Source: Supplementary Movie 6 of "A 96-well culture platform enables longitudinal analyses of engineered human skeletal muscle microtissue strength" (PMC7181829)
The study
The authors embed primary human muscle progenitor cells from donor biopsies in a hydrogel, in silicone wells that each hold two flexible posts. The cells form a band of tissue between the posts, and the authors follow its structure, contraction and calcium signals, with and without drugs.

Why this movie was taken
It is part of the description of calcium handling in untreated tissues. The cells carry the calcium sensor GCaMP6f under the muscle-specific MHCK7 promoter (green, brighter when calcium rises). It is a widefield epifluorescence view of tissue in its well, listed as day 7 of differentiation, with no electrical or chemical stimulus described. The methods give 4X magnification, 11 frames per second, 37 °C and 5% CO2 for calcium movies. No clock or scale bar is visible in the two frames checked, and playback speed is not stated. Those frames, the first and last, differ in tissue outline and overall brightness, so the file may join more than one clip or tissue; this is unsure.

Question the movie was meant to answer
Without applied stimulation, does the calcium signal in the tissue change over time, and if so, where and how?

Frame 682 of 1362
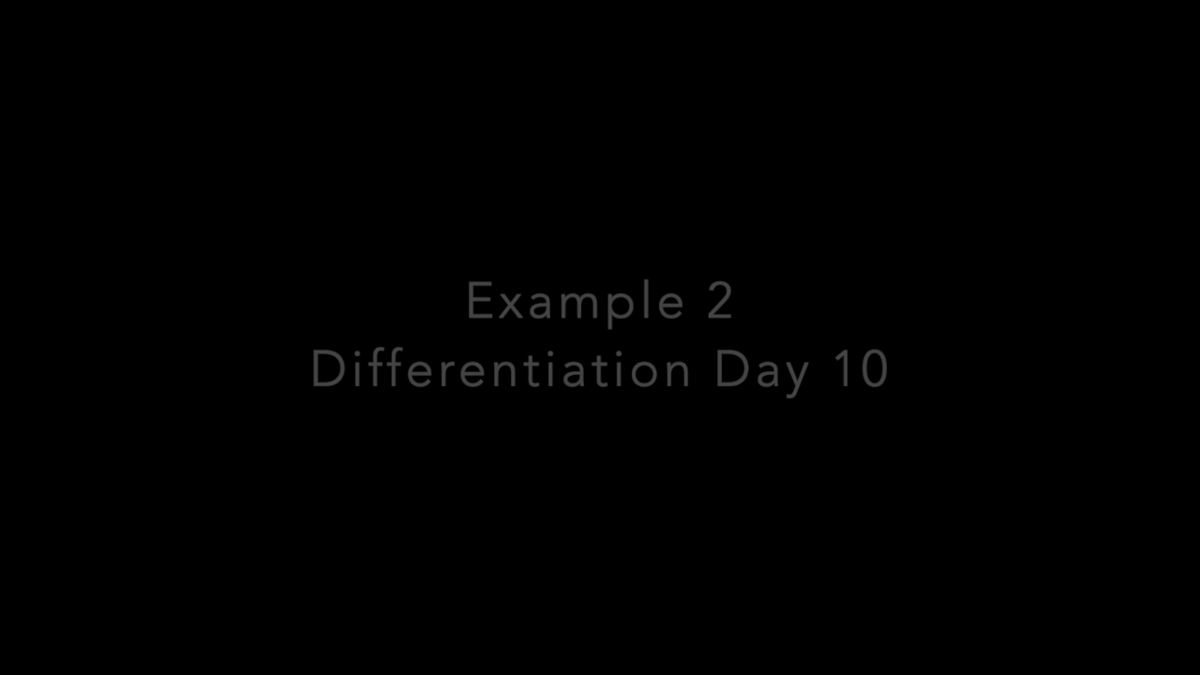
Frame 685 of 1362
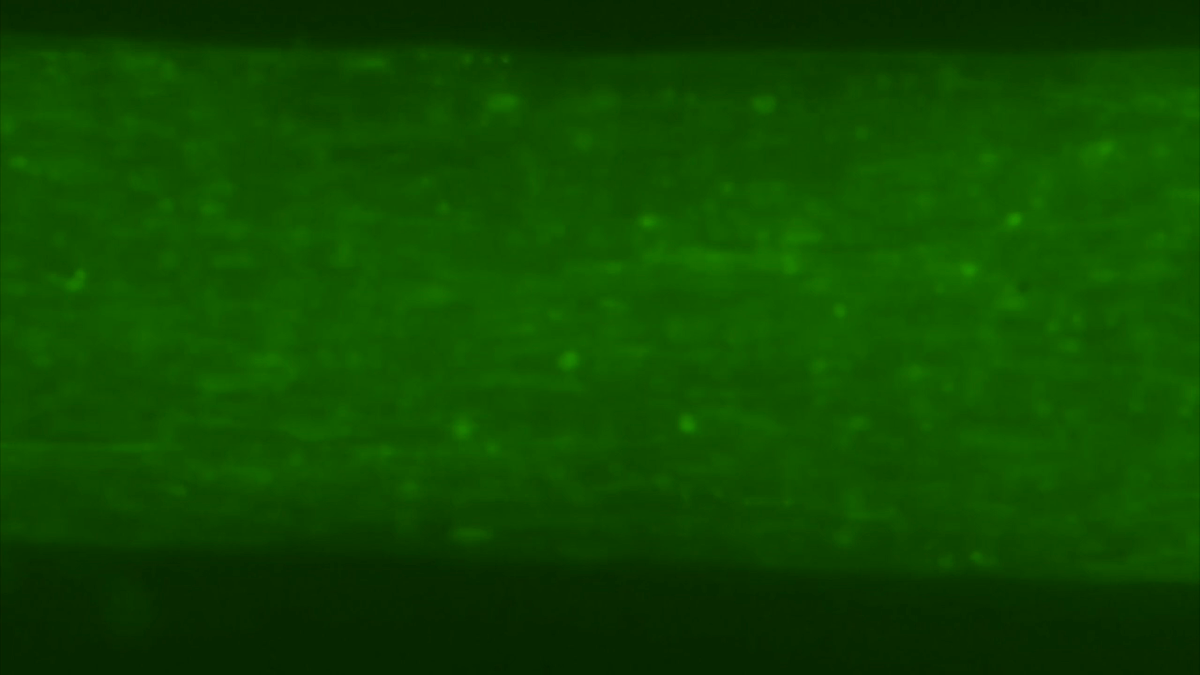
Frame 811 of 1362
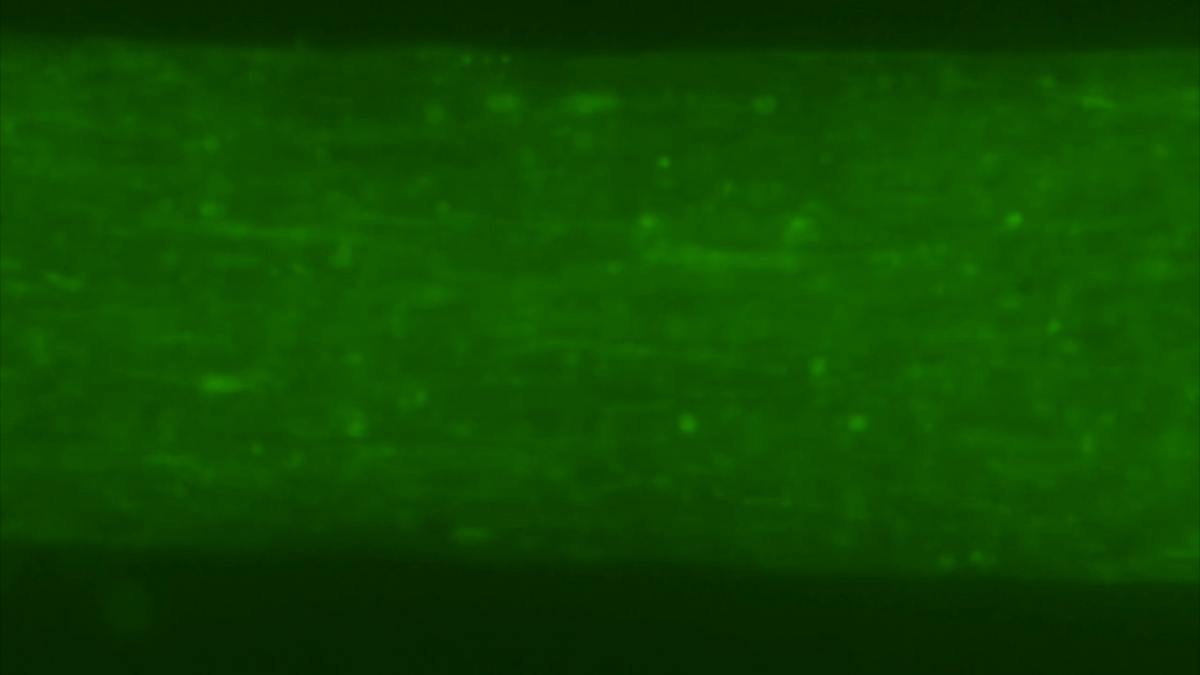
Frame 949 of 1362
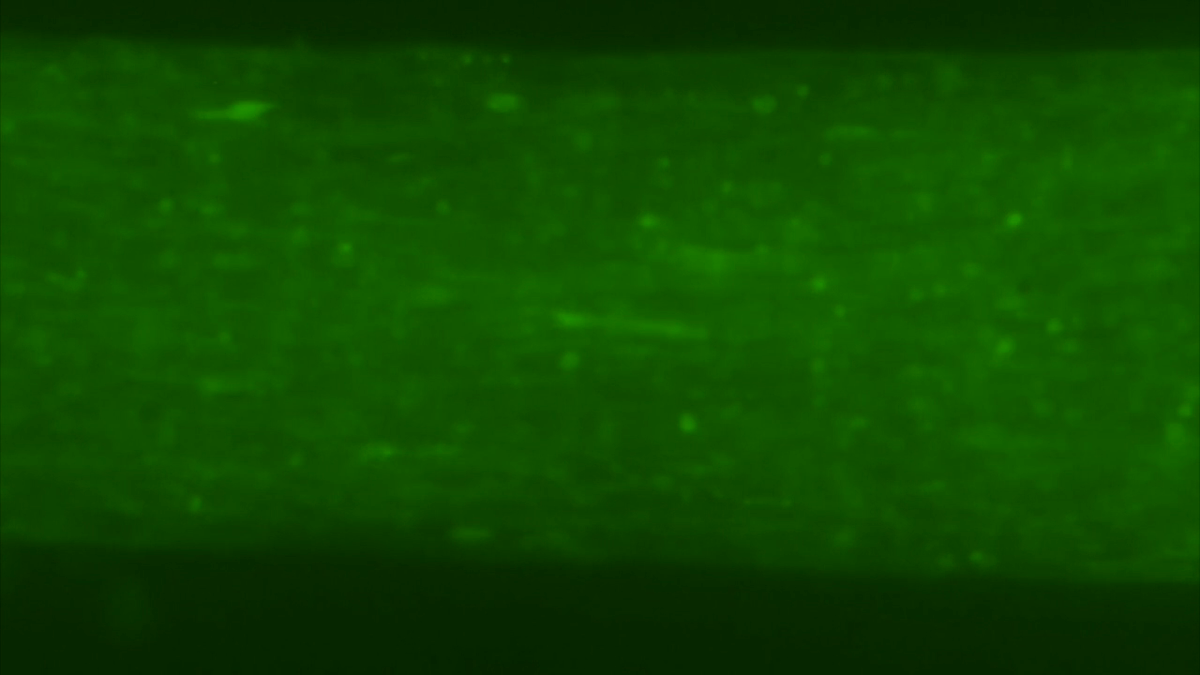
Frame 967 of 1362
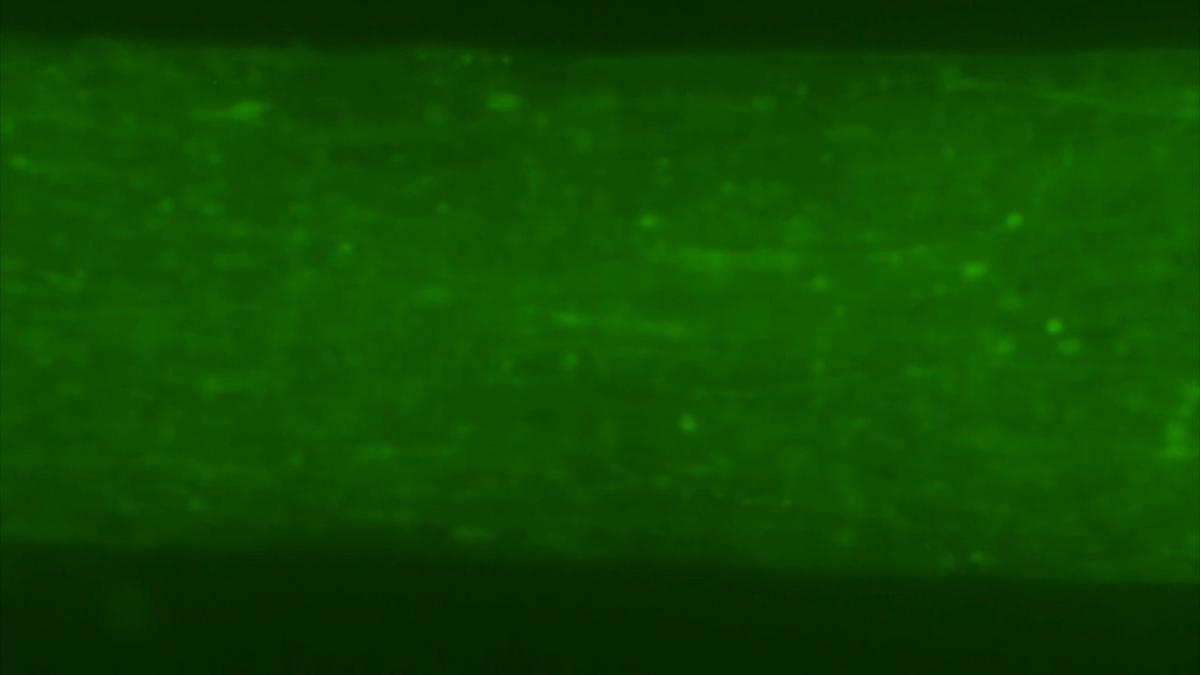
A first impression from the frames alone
A second, distant round cell repeats at nearly the same interval as the one already described, slightly out of phase. Seen: the lower round cell is bright at 728, weak at 757-785, bright at 811-841, weak at 870, bright at 898-926 and weak at 949. That puts three rises about 85-90 frames apart. The upper round cell jumps at 739, 826 and 916. Two round cells on opposite sides of the band therefore share an interval of about five held images, with the lower one probably slightly ahead. Its steady neighbour argues against an illumination flicker. Inference: unfused muscle cells may have an intrinsic pacemaker, such as cyclic store release or slow membrane depolarisation, with a typical period but no common phase. This strengthens the possible rhythm but does not prove it.

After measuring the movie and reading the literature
Round muscle spots flash repeatedly, no shared beat
In lab-grown human muscle, two distant round spots each flash three times at nearly the same spacing, but many spots share that rough spacing, their flashes are not synchronised, and a true rhythm beyond a recovery pause is not shown.

The first reader saw correctly. In the Day 10 clip a compact spot low in the band brightens at frames 721, 811 and 898, and a distant spot near the upper margin at 739, 826 and 916, while a bright neighbour of the lower spot hardly changes. This stretch holds only 17 separate images, so each spot gives two intervals of about five images. The lower spot leads in two of three cycles; in the third, both start in the same image. Refresh, looping, flicker and focus do not explain the rises.

The match between the two spots carries little weight. In the same clip 200 of 363 blobs brighten at least once, with intervals centred on six images. Of 153 pairs of three-rise blobs, 60 share both intervals within one image and 19 also share timing. Onsets are spread evenly, so no common drive is seen.

Whether each spot is rhythmic is the real question, and the test is mostly negative. A spot takes about four images to fade, so random firing with a recovery time already yields a typical spacing. Against that null, Day 10 is partly more regular, but the result weakens when only round, separate spots are kept, and Days 7 and 14 do not differ. The longest record, Movie S9, shows trains of up to 20 peaks, yet only 5 of 27 distinct blobs are more regular than a 3-image dead time, and 1 of 27 than its own shortest interval. That tissue also had d-tubocurarine and acetylcholine, and blobs with five peaks give a weak test. Synchrony in S9 is near zero (p=0.067, 351 pairs). Two spots in untreated tissue before acetylcholine in S8 repeat at 1.4-2.1 s. Decay times suggest S6 plays in real time, making the reported interval about 1.5 s; this is inferred.

So repeated, unsynchronised flashing is seen. A pacemaker is possible in a few spots but unproven; its cause, and whether the spots are unfused cells, are untested. The paper says few mononucleated cells remain by Day 7.

The paper reports spontaneous myotube transients and shows this movie without intervals, and measures one region per tissue. Spontaneous transients in the same reporter system are known, as is intrinsic firing of cultured myotubes. What remains new is a spot-by-spot description of spacing and lack of phase, which I did not find in print within a limited search. I rate it a modest extension of known behaviour.

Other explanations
1. Intrinsic pacemaker in each spot, regular beyond a recovery time (about 20%). For: Day 10 tests, visible trains in S9. Against: 22 of 27 S9 blobs do not beat a 3-image dead time and 26 of 27 do not beat their own shortest interval; Days 7 and 14. The test is weak for blobs with five peaks, and S9 is drugged, so a pacemaker is not excluded.
2. Coupling or common drive of this pair (about 3%). For: lag 0-1 image over three cycles; S9 pair correlation p=0.067. Against: 19 of 153 pairs do as well, onsets are spread evenly.
3. Video artefact: 90 frames is both 5 holds and 3 refresh periods; loop; lamp flicker (under 2%). Against: rises at 739, 826, 898 and 916 are off refresh frames, refresh changes these spots by about 1 grey level, neighbour steady, no recurrence at lag 5.
4. Alias of a faster rhythm through thinning 11 frames/s to about 3.4 (about 5%). Against: rises outnumber falls (183 vs 55 large steps), decay times agree with other movies. Raw frames would settle it.
5. Focus or motion (about 3%). Against: position and size fixed in crops.

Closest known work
Nearest: PMC4337710 (opened), human myobundles with the same MHCK7-GCaMP6 design, spontaneous calcium transients and twitching. Left as new: intervals and phases of single compact spots.
PMC5095645 (opened): rat myotubes cultured without nerve fire spontaneously; subthreshold potential frequency depends on voltage. Electrical readout, and in most cultures synchronous bursts.
PMC6516829 (opened): related 3D human muscle, spontaneous twitches and spontaneously active fibres; no interval analysis in passages read.
PMC8693863 (opened): calcium pulse in nascent mouse myotubes, one image per minute.
PMC5059139 (abstract only): asynchronous single-cell calcium oscillations in the embryonic heart crescent; different tissue.

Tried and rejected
Against rhythm: S9 dead-time test, 22 of 27 blobs not more regular at 3 images, 26 of 27 at own minimum; Days 7 and 14 not regular; Day 10 weaker after removing duplicates and long blobs. Against constant lead: third cycle. Artefacts rejected: keyframe or hold beating, looping, flicker, focus. Coupling of the pair rejected as unnecessary. A first null-model script printed nothing and was rewritten. The first S9 detector had a 1 s floor, replaced by prominent peaks, where peaks under about 0.75-1 s apart may still merge. Two S9 blobs with CV 0.18 were one elongated fibre counted twice, merged in a check. Blobs at the lower edge of S7/S8 that brighten steadily alike were ignored, probably on-screen text.

